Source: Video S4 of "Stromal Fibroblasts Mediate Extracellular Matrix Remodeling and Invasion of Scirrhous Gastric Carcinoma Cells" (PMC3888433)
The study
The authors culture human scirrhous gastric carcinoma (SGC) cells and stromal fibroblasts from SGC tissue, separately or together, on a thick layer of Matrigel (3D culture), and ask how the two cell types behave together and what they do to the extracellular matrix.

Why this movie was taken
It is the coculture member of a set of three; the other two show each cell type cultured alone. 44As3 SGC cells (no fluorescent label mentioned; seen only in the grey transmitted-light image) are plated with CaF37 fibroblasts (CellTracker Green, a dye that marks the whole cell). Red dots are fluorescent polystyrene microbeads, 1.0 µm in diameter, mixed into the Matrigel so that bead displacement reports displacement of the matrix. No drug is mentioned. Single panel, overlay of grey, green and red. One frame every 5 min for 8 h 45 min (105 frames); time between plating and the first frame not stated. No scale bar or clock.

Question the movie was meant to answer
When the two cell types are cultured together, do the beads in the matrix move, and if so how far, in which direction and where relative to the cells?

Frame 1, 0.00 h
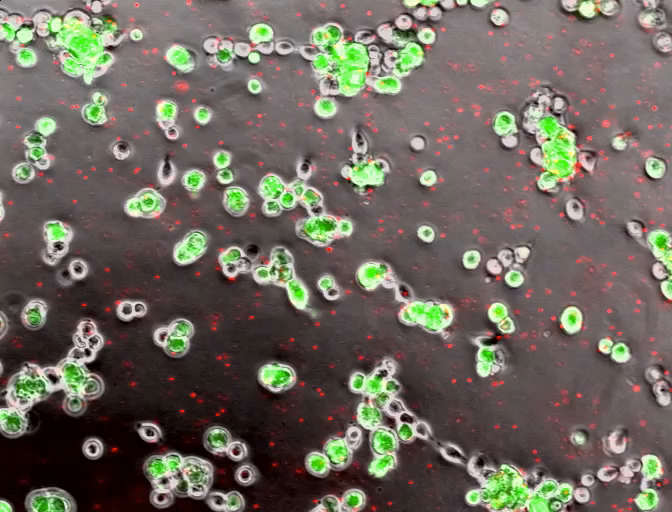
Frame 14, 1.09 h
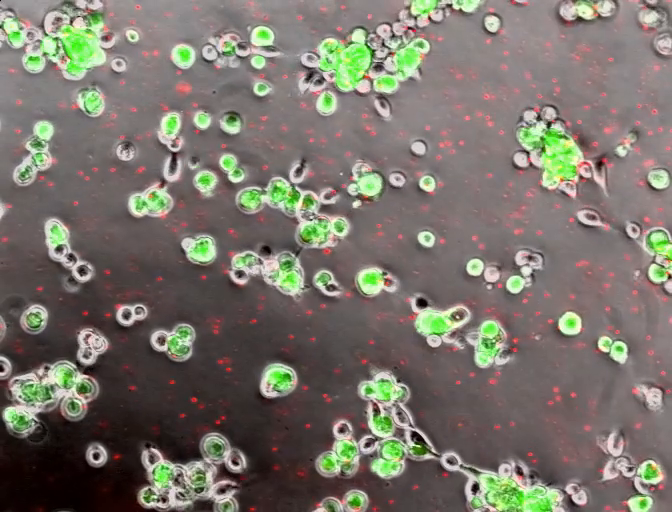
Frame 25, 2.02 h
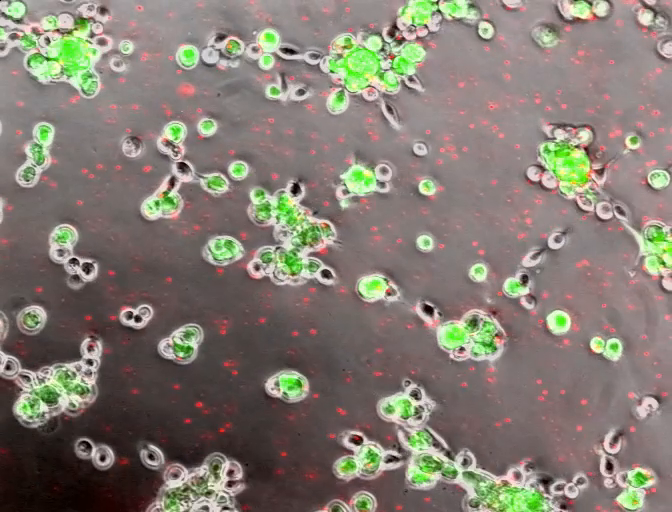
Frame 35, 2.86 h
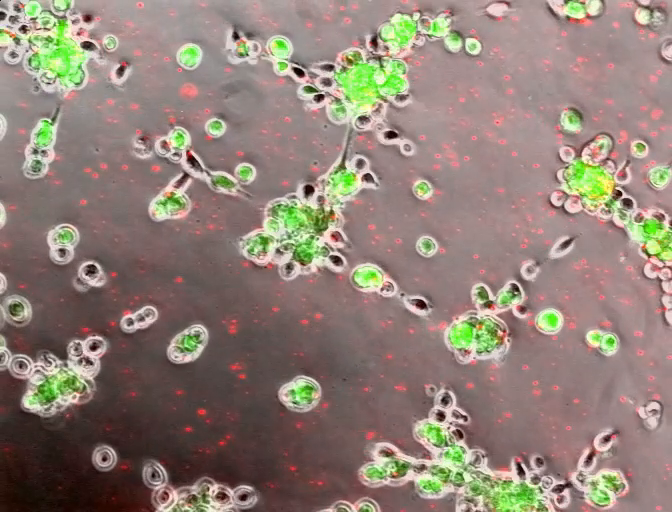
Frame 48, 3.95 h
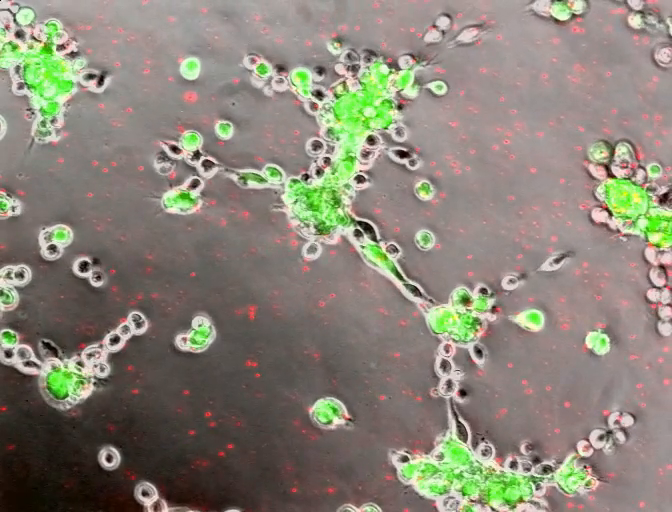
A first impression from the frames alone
Isolated fibroblasts stay round for hours, and one elongates only once linked through an unlabelled cell. Seen: the labelled cell near the upper-left cluster remains mostly round for over 6 h even as the gel moves, then becomes linked through an unlabelled cell around frame 83 and elongates into the leading link of the cluster (87-105). The labelled cell or pair at right never visibly gains such a contact and stays rounded to the end. Established: fibroblasts often stay rounded on soft basement-membrane gel. Inference: contact with a carcinoma cell, or tension delivered through it, may switch a fibroblast into a pulling state. That could explain weak bead movement in the fibroblast-only culture. The pointed fibroblast near the lower-right aggregate at about frame 48 is a possible counterexample, since contact there is unclear.

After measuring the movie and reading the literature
Lone fibroblasts reach out before visible touch
In one movie, three of three scorable isolated fibroblast objects put out a pointed arm before any visible contact with the cell group they later joined, so touching a cancer cell does not appear to start the reaching, although in the two whose bodies lengthened the strongest lengthening came at or after contact.

The first reader saw a fibroblast near the upper-left cluster stay round for over six hours, link to an unlabelled cell near frame 83, then elongate, and proposed that touching a carcinoma cell switches fibroblasts into a pulling state. No pulling test or full census could be run, so cause stays untested.

The roundness and late elongation are real. The cell's aspect ratio stays near 1.0-1.25 until about frame 79, apart from a transient at frames 12-13, then reaches 1.30 at frame 85 and 1.80 at 91. The green pair at right stays compact to the end.

The order of events contradicts the switch. The cell shows a thin process towards the cluster at frame 58, and a growing one crosses an open gap at 78-82 before meeting the unlabelled cell at 83. It had touched another unlabelled cell at 23-24 and stayed round for about 4.6 hours more. A second round fibroblast points at the aggregate at 44-49, withdraws, and reaches again at 52-53 before joining. A lower object extends a process from frame 43 and bridges the gap only at about 57-60. So a process precedes resolved contact in three of three scorable objects; threads finer than the resolution cannot be excluded.

Two other movies agree by example. In Video S1, fibroblasts or small clumps touch carcinoma cells for up to nine hours and stay round. In Video S3, without carcinoma cells, one fibroblast grows a long branched process before reaching its neighbour, and a single cell elongates across a clear gap before joining a group.

The ordinary reading is: round by default, reaching out, then held elongated once anchored. Some measurements go against its second half. The lower object links but its body stays compact (1.04-1.13). The S3 cell reaches 1.93 before joining. Crawling against the beads occurs in all three reaching objects but also in the pair that never elongates. In favour of a role for the link, both cells whose bodies lengthened in the main movie did so most at or after contact.

The paper states that fibroblasts alone are round with small protrusions and shows protrusions spanning gaps between clusters (Fig. 2A). The nearest paper, a review citing this work, says both cell types extend long protrusions through which they then associate. Neighbour-guided orientation and directed migration on deformable gels are known in other cells. What remains new is single-cell timing in three objects.

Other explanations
1. Carcinoma contact switches the fibroblast on (first reader). For: the largest elongation follows or coincides with the link in 2 of 2 elongating cells of the main movie. Against: UL's earlier touch at 23-24 had no shape effect; process before contact in 3 of 3; in S1 fibroblasts or small clumps touch carcinoma cells up to ~9 h and stay round; extension in fibroblast-only S3. As a necessary or sufficient trigger: about 0.07, left above zero because unresolved threads are possible.
2. Tension through an established link stretches the body (late phase only). For: order of events in UL and the right cell. Against: the lower object stays compact after linking; cannot explain the first process. As a contributor: about 0.4; untested.
3. Gel strain from distant aggregates orients the process. For: processes point at aggregates, beads move; known in other cells. Against: UL crawled left while its local gel moved right; chemotaxis or nearest neighbour predicts the same direction. About 0.35; untested.
4. Random processes kept only when they hit something. For: withdrawal at 50-51, bulge at 12-13. Against: 3 of 3 recorded processes faced a group, but the cases were chosen because they joined. About 0.35.
5. Artefact (mask, brightness steps, overlapping cells). Threshold tests agree and raw frames show the same; the bulge at 12-13 may be overlap. About 0.05 for the main events.

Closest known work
Nearest: PMC4695876 (opened), a review citing this work: 'both cells attract each other and extend long protrusions through which they subsequently associate'. Same order, protrusion then association. Left as new: only frame-by-frame timing in three objects, and one touch without shape change.
PMC3888433 (opened): round fibroblasts, protrusions between clusters, coculture-dependent contractility.
PMC2711623 (opened): cells are usually round on soft linear gels unless very close or in contact; on fibrin, fibroblasts and stem cells deform the gel, and stem cells orient to neighbours at a distance. Differs in gel and in single-type culture.
PMC9424768 (opened): airway smooth muscle cells on Matrigel with collagen I migrate directionally and link into networks through actomyosin; N-cadherin is needed for stable links, with little effect on attraction. Differs in cell type, no carcinoma cells.
PMC11498225 (not opened, abstract): contact with profibrotic macrophages triggers fibroblast contraction; nearest precedent for a contact switch, other partner and read-out.
PMC8077938 (not opened, abstract): model of contact through substrate deformation.

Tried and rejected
Contact as trigger: rejected on order of events (3 of 3) and on S1 and S3 examples. Passive transport of UL by the gel: not supported by bead-corrected motion, but crawling is not specific to elongating cells (the pair crawls too). Mask-threshold artefact: rejected. Automatic scoring of every isolated fibroblast was not done; masks merge when cells join aggregates. The S3 single cells were measured by brightness because they are weakly green, so they are called fibroblasts from the culture, not from the dye. Videos S2, S6, S7 not opened; S5 too crowded from its first frame.

